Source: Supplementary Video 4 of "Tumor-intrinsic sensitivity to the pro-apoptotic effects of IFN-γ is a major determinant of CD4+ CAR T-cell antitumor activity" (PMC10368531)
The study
The authors treat mice carrying B-cell tumors with anti-CD19 CD4+ CAR T cells (CAR4) and use two-photon imaging in the bone marrow of live mice to study how tumor cells die.

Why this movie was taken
It is one of a set comparing CAR4 T cells of different genotypes. Here the CAR4 T cells lack perforin (Prf1-/-) and the host is a wild-type C57BL/6 mouse, sublethally irradiated, given pro-B tumor cells, then CAR4 T cells 6 days later and imaged about 2 days after that. CAR4 T cells express GFP (green). Tumor cells carry a CFP-YFP FRET reporter of caspase 3 activity: live cells are shown white, apoptotic cells (FRET lost) blue. Circles and the printed tally are author annotations: white for a death scored as following contact with a CAR4 T cell (direct), red for one without visible contact (indirect). Single panel, maximum projection of a 30-40 µm thick volume, one frame per minute, clock 00:00 to 00:59 (h:min). Scale bar 30 µm.

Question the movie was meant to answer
When CAR4 T cells lack perforin, do tumor cells become apoptotic, and where are the CAR4 T cells relative to them?

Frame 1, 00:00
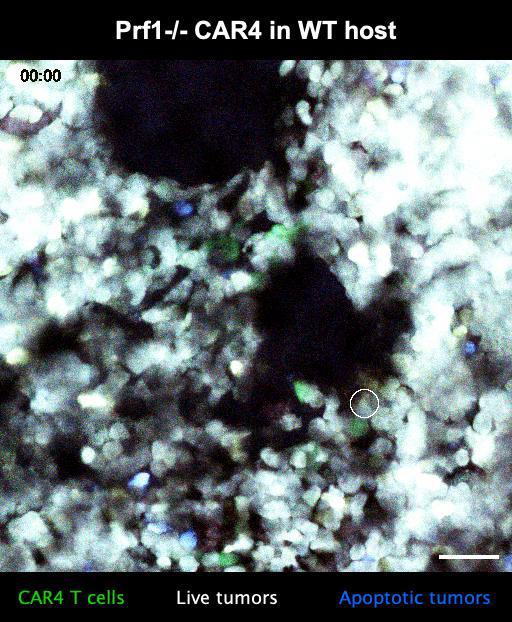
Pro-B tumor cells have packed this bone marrow so densely that they crowd around the unlabelled spaces, which are probably bone or vessel lumens. Among them are only a handful of GFP-expressing CAR4 T cells, some rounded and others elongated. Normally a CAR T cell binds CD19, forms a synapse and releases perforin and granzymes; perforin lets granzymes into the target cytosol, where they trigger caspase activation. These T cells cannot use that route, but they can still recognise CD19, and in other settings CD4+ T cells also kill through death ligands such as FasL or through secreted cytokines such as IFN-γ. The reporter shows when a tumor cell commits: active caspase 3 cuts the CFP-YFP linker and FRET is lost.

Most tumor cells are alive now, with FRET intact, but several scattered ones have already lost it. Some of these, such as the one beside the largest dark space, have no T cell touching them. Their deaths began before filming, so a T cell may have left, and spontaneous death is also possible. The authors' direct-death circle lies next to a CAR4 T cell, but no clear FRET loss is visible inside it yet. In this projection, apparent contact could also be overlap in depth.

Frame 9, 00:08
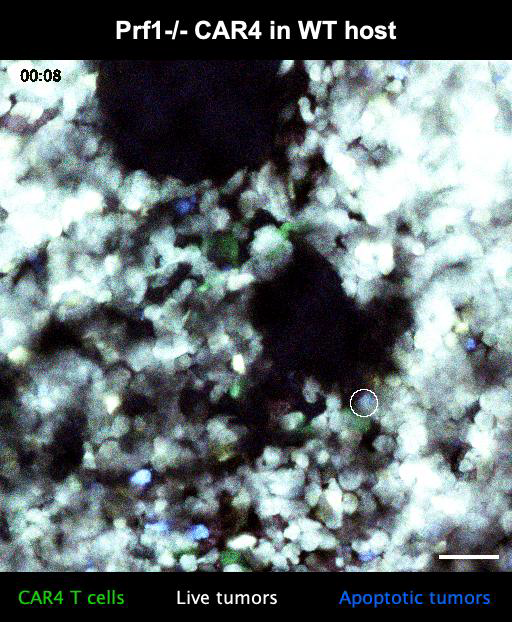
The circled tumor cell is now activating caspase 3, so a tumor cell touching a CAR4 T cell can enter apoptosis even though that T cell has no perforin. Its FRET signal drifts down slightly over the first minutes, drops clearly from about 00:05 to 00:06 and is low by 00:08, while a dim, rounded CAR4 T cell stays against it throughout. Apparent contact was there from 00:00, so it preceded the clear drop by about five minutes or more, with its start unseen. That order fits death-receptor killing: cytotoxic mouse CD4+ T cells are reported to rely on FasL engaging Fas (PMC6470706), which activates caspase 8 and then caspase 3. The movie does not identify the ligand, and cytokine or coincidental death remains possible.

Other CAR4 T cells are more mobile: one at the edge of the central dark space elongates, squeezes between neighbours and leaves by 00:08. Farther up that edge, an elongated CAR4 T cell now abuts a large, rounded, FRET-intact tumor cell or tight cluster, so contact alone has not triggered visible caspase activity there. Most earlier apoptotic cells persist, still without an obvious T cell partner.

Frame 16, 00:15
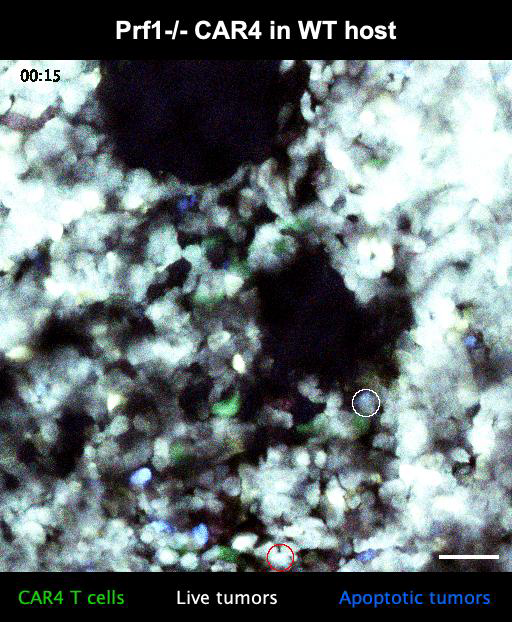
The first circled tumor cell is now held in the apoptotic state: its FRET stays low, as expected because caspase cleavage of the reporter is irreversible. It has not visibly fragmented, and the dim CAR4 T cell still sits against it at 00:15, so this T cell has not moved on after caspase activation.

From 00:12 the authors also mark a tumor cell as an indirect death. It still has FRET, so the circle anticipates caspase activation. No CAR4 T cell visibly touches it, the nearest being roughly 25 µm away, a distance a secreted cytokine such as IFN-γ could cover, though an earlier contact or spontaneous death would look the same so far.

Elsewhere, the CAR4 T cell below the central space grows from a small spot into a broad crescent, probably moving into the imaged volume and bending around an unlabelled neighbour, with no FRET loss beside it. The large rounded tumor cell or cluster also remains FRET-intact with CAR4 T cells close by, so proximity alone still does not predict death.

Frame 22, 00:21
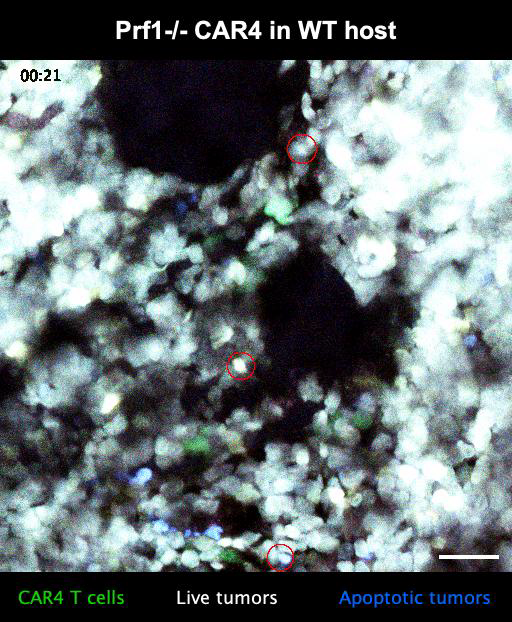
The tumor cell marked earlier as an indirect death is probably starting to activate caspase 3: reduced FRET appears faintly along its edge around 00:19 and over more of it at 00:21, still with no CAR4 T cell visibly touching it. The change is still small, and an apoptotic neighbour could overlap in depth. From 00:20 the authors mark two more indirect deaths, both still FRET-intact. The nearest visible T cells are roughly 30-45 µm away, but the crescent-shaped one was only about 20 µm from one of these targets at 00:15, so present distance does not exclude earlier contact.

That CAR4 T cell then crawls away, covering about 25 µm in six minutes. Another compacts and moves off the large rounded tumor cluster, which keeps its FRET, so this encounter ended without visible caspase activation. By contrast, the dim T cell remains beside its apoptotic target, and a second dim T cell has crept about 10 µm toward that pair since 00:15. Near the bottom, previously apoptotic cells now form a row of smaller pieces, probably apoptotic fragmentation.

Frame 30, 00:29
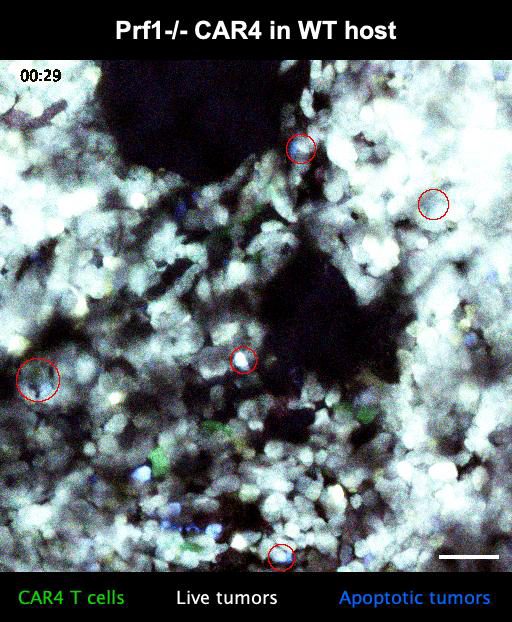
Caspase activation is now spreading among tumor cells that no CAR4 T cell visibly touches. The target near the bottom keeps its reduced FRET throughout, supporting the earlier tentative reading. The one beside the large upper space loses FRET over part of its area by 00:28 to 00:29. The bright T cell roughly 30 µm from it at 00:21 thins by 00:26 into a faint streak about 24 µm away, without visibly reaching it. The target beside the central space changes only slightly, though it is so bright that loss in its core would be hard to see.

The authors add two more indirect deaths, both about 70 µm or more from any obvious T cell. FRET is already slightly down in the one in the dense upper marrow and in one small part of the far-left area. In breast tumoroid cultures, activated T cells killed bystander tumor clusters 200-250 µm away through IFN-γ and TNF within five days (PMC11967296), so a slow diffusible signal is plausible, but earlier contact, hidden T cells or spontaneous death remain possible.

Meanwhile, the CAR4 T cell that left the central space crawls another 20 µm and meets an already apoptotic tumor cell by 00:28. Here contact follows death, so adjacency alone cannot identify the killer. The second dim T cell also closes to about 13 µm from the one at the direct target, well after that death.

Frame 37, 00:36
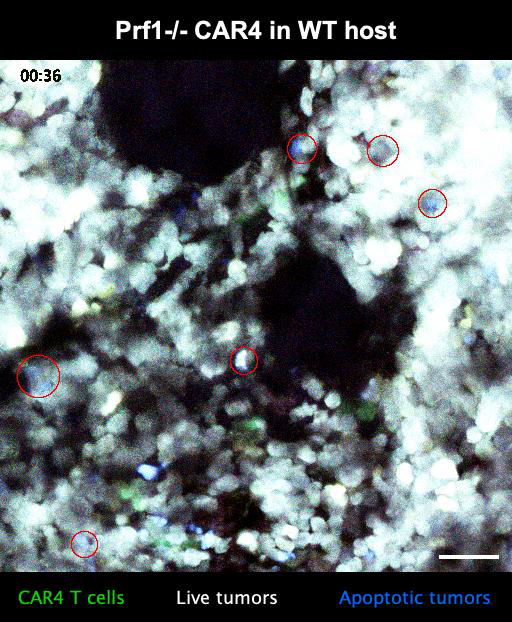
Caspase 3 activation is advancing in several marked tumor cells at once, still without visible CAR4 T cell contact. The target in the dense upper marrow now has clearly reduced FRET, although the nearest obvious T cell is roughly 65 µm away. FRET also falls across part of the marked area at the far left and, by 00:36, along the edge of the target beside the central space. This separation favours a diffusible or delayed signal over a current synapse. T cell-derived IFN-γ is a candidate, but the movie cannot exclude earlier contact or spontaneous death.

Two earlier deaths are now breaking down: the bottom target sheds a small low-FRET piece by about 00:35, and the direct-death target has shrunk to an irregular body, its dim T cell still beside it.

The T cell that met an already apoptotic cell slides around it, then crawls off by about 00:35, leaving the low-FRET cell behind. A small patch of CAR4 T cell signal, either another cell or part of the faint one nearby, appears about 15 µm from the dying cell beside the large upper space around 00:32, after its FRET loss had begun. The authors mark two more indirect deaths: the one left of the bottom fragments has already lost part of its FRET, the other in the upper marrow almost none.

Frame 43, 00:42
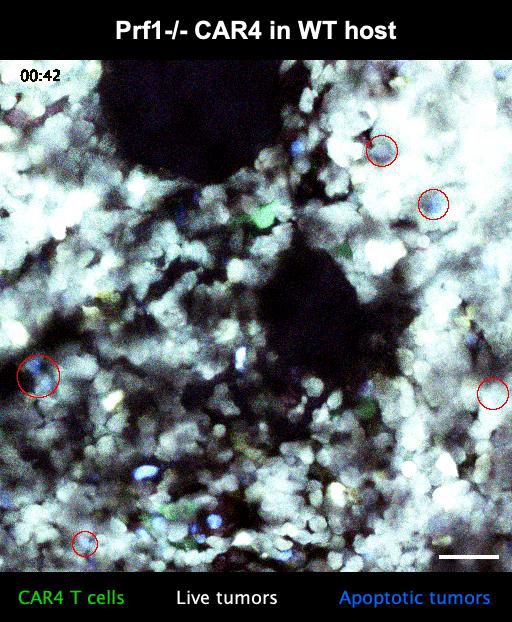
Several tumor cells are moving from caspase 3 activation into the dismantling phase of apoptosis. The upper and lower low-FRET parts of the far-left target pull apart by about 00:38 to 00:40, consistent with fragmentation, although they could be two dying neighbours. The bottom target, no longer circled, has shed separate small bodies by 00:38. Beside the large upper space, the FRET-intact part of the marked area disappears, leaving a small low-FRET body, which suggests shrinkage, though a live neighbour may have moved away. The target beside the central space narrows and shows FRET loss at its edges; its core is too bright in this display to judge, so the loss there may be underestimated.

None of these indirect targets has an obvious CAR4 T cell attached. The brightest T cell compacts about 40 µm from the upper dying cell. The one that earlier met a dead cell crawls roughly 20 µm toward the apoptotic fragments near the bottom, again arriving after those deaths, while the T cell below the central space fades from view.

The authors mark another indirect death at the far right from 00:40. It remains FRET-intact, about 60 µm from the nearest obvious T cell, so its cause remains unresolved. A low-FRET cell they do not score also comes into view at the far-left margin, so the circles do not capture every dying cell.

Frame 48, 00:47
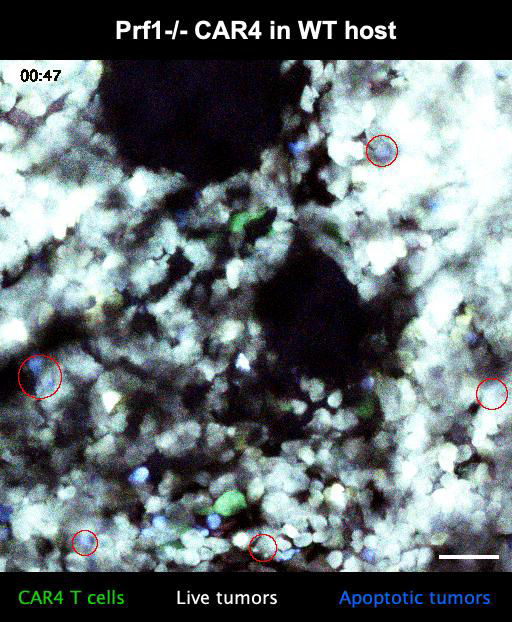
A perforin-deficient CAR4 T cell is still patrolling the marrow, passing over a tumor cell that had already died. Near the bottom it crawls roughly 25-30 µm in five minutes (about 5 µm/min), overlaps a low-FRET apoptotic body at 00:45 to 00:46, then clears most of it by 00:47 as a compact, brighter cell with a short tail. The body stays where it was, so this was a brief passing contact or a crossing at another depth, and not a cause of its death.

Caspase 3 activity continues in tumor cells without visible partners: FRET is now lower in the marked cell at the upper right and more fully reduced in the small marked cell left of the bottom fragments. The far-right target shows at most a slight drop. A newly marked indirect death, about 28 µm from the moving T cell, lacks clear FRET loss. Its cause is open, since T cells have recently crossed this neighbourhood.

The upper T cell stretches into a crescent around an unlabelled gap, probably squeezing past an obstacle.

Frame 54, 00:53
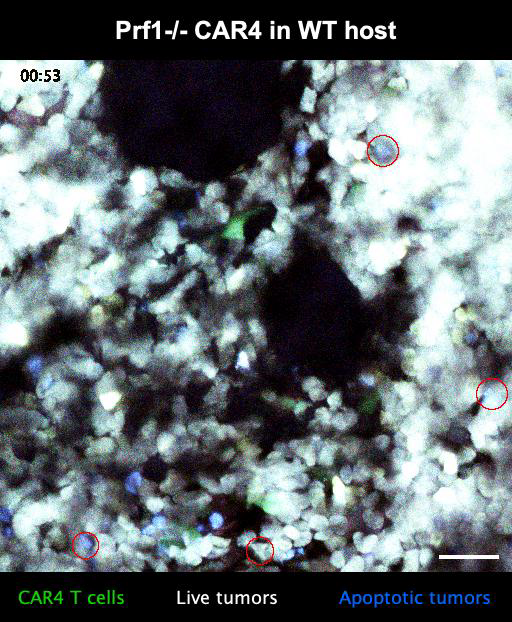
A perforin-deficient CAR4 T cell is now probing living tumor cells without triggering visible caspase 3 activation in them. The bright T cell near the bottom polarises, trailing a thin tail (probably its uropod) from about 00:49 to 00:51. It pushes roughly 17 µm into a FRET-intact cluster and shortens its tail by 00:53. The low-FRET body it passed stays behind. Death-ligand signalling could take longer than these few minutes of contact, so FRET-intact neighbours do not show that the encounter is harmless. Below the central space, a smaller T cell elongates against another FRET-intact tumor cell, also without a response.

At the far right, the marked tumor cell shows a modest but clearer FRET drop with no visible T cell attached, consistent with slow or early caspase activation. The marked cell at the bottom remains FRET-intact, with the bright T cell still about 20 µm away.

The upper T cell gathers on one side of its unlabelled gap, so it is reshaping more than travelling.

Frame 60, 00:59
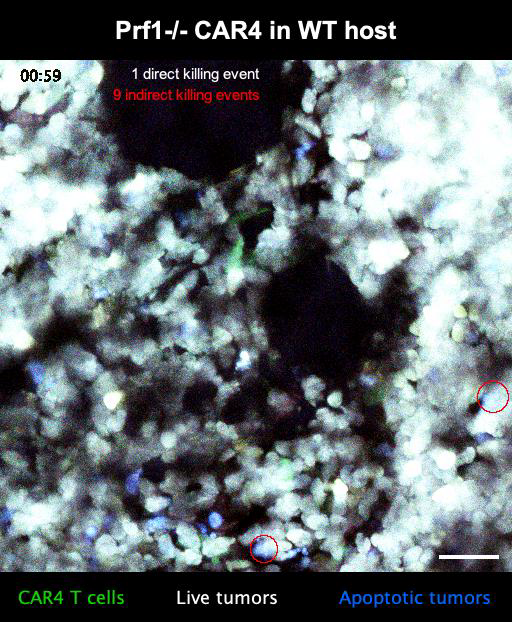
The last marked tumor cell, at the bottom, now activates caspase 3: its FRET starts to fall around 00:54 to 00:55, drops within about five minutes and is clearly reduced over much of it by 00:59. No CAR4 T cell visibly touches it. The bright T cell that was about 20 µm away crawls roughly 20 µm farther off through the cluster above, dimming as it probably changes depth, and only faint T cell signal remains roughly 25 µm from the target. The far-right target still shows only partial FRET loss, though bright neighbours overlap it.

The upper T cell, which had been mostly reshaping, now migrates. Its body flows about 15 µm along the unlabelled gap, trailing a thin extension, and reaches a FRET-intact tumor cell that shows no response.

The authors' tally is one direct and nine indirect deaths. Perforin in the CAR4 T cells is therefore not needed for tumor apoptosis here, and most scored deaths occur away from visible T cells. That fits a diffusible signal such as IFN-γ. This wild-type host still has perforin, so unlabelled host killer cells are another possible cause, and the movie alone cannot exclude earlier contacts, unseen CAR4 T cells or spontaneous death.

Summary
CAR4 T cells recognise CD19 on pro-B tumor cells, but without perforin they cannot deliver granzymes efficiently into the target cytosol. Caspase 3 activation, read as FRET loss, must then arise by another route, such as death-receptor signalling, cytokine effects, unlabelled host killer cells or spontaneous death. At 00:00 a few CAR4 T cells move among densely packed tumor cells, some already apoptotic. A tumor cell beside a dim CAR4 T cell loses FRET, most clearly from 00:05 to 00:08, and has shrunk to an irregular body by about 00:35; it is the only death scored as direct. From about 00:19 to 00:21 marked tumor cells without visible T cell contact follow, with several losing FRET together by 00:36 and one shedding small pieces by 00:38. The last marked cell activates caspase 3 from about 00:54. One CAR4 T cell appears to crawl about 180 µm in 48 minutes (mean about 4 µm/min), touching cells already dead and living cells that show no response. The authors count one direct and nine indirect deaths, and some unmarked low-FRET cells also appear.

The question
Yes, tumor cells become apoptotic, and this part is answered clearly. One does so beside a CAR4 T cell (00:05 to 00:08, still adjacent at 00:35). The other marked cells lose FRET to varying degrees with no visible CAR4 T cell attached, often tens of micrometres away (00:36, 00:47, 00:59); loss in the central-space and far-right cells is hard to judge because of high brightness or overlap. The cause is only partly answered. Distance argues against a synapse at the moment of FRET loss and fits a diffusible signal such as IFN-γ, but no cytokine is imaged. Companion movies point the same way: the authors count three direct and six indirect deaths with wild-type CAR4 T cells (75 min), but three direct and one indirect with IFN-γ-deficient ones (60 min). This wild-type host still has perforin, yet four indirect deaths are also counted in a perforin-deficient host given wild-type CAR4 T cells. These are single fields of differing tumor density. Earlier contact, hidden T cells and spontaneous death remain possible, and there is no T cell-free baseline.

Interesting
Caspase 3 activation has different tempos, but they do not separate direct from indirect deaths. Most of the FRET loss takes about 6 minutes in the contacted cell, about 5 in the last indirect one, 8 to 13 in others and nearly 20 in one upper-marrow cell. Once triggered, caspase activation may run similarly whatever the upstream signal. Confidence is low, given one direct event and overlap in depth. Test: single-cell FRET traces in 3D, with Fas- or IFN-γ receptor-deficient tumor cells.

A dim, rounded CAR4 T cell stays within about 10 µm of its starting place from 00:00 to 00:47, beyond its target's death, while others crawl; a second dim T cell joins it by about 00:33. In cytotoxic T cells, failed perforin killing prolongs the synapse, and release normally follows caspase activation in the target (PMC6470706), so staying this long after FRET loss is unexpected. It may be arrested, exhausted or dying. That it stays is fairly sure; why is not. Test: T cell calcium and viability reporters.

Apoptotic bodies persist: one below and left of the central space is present at 00:00 and still there at 00:59, so clearance seems slow. Irradiation or the tumor load may leave too few competent phagocytes. Confidence is moderate. Test: label macrophages and measure engulfment times with and without irradiation.

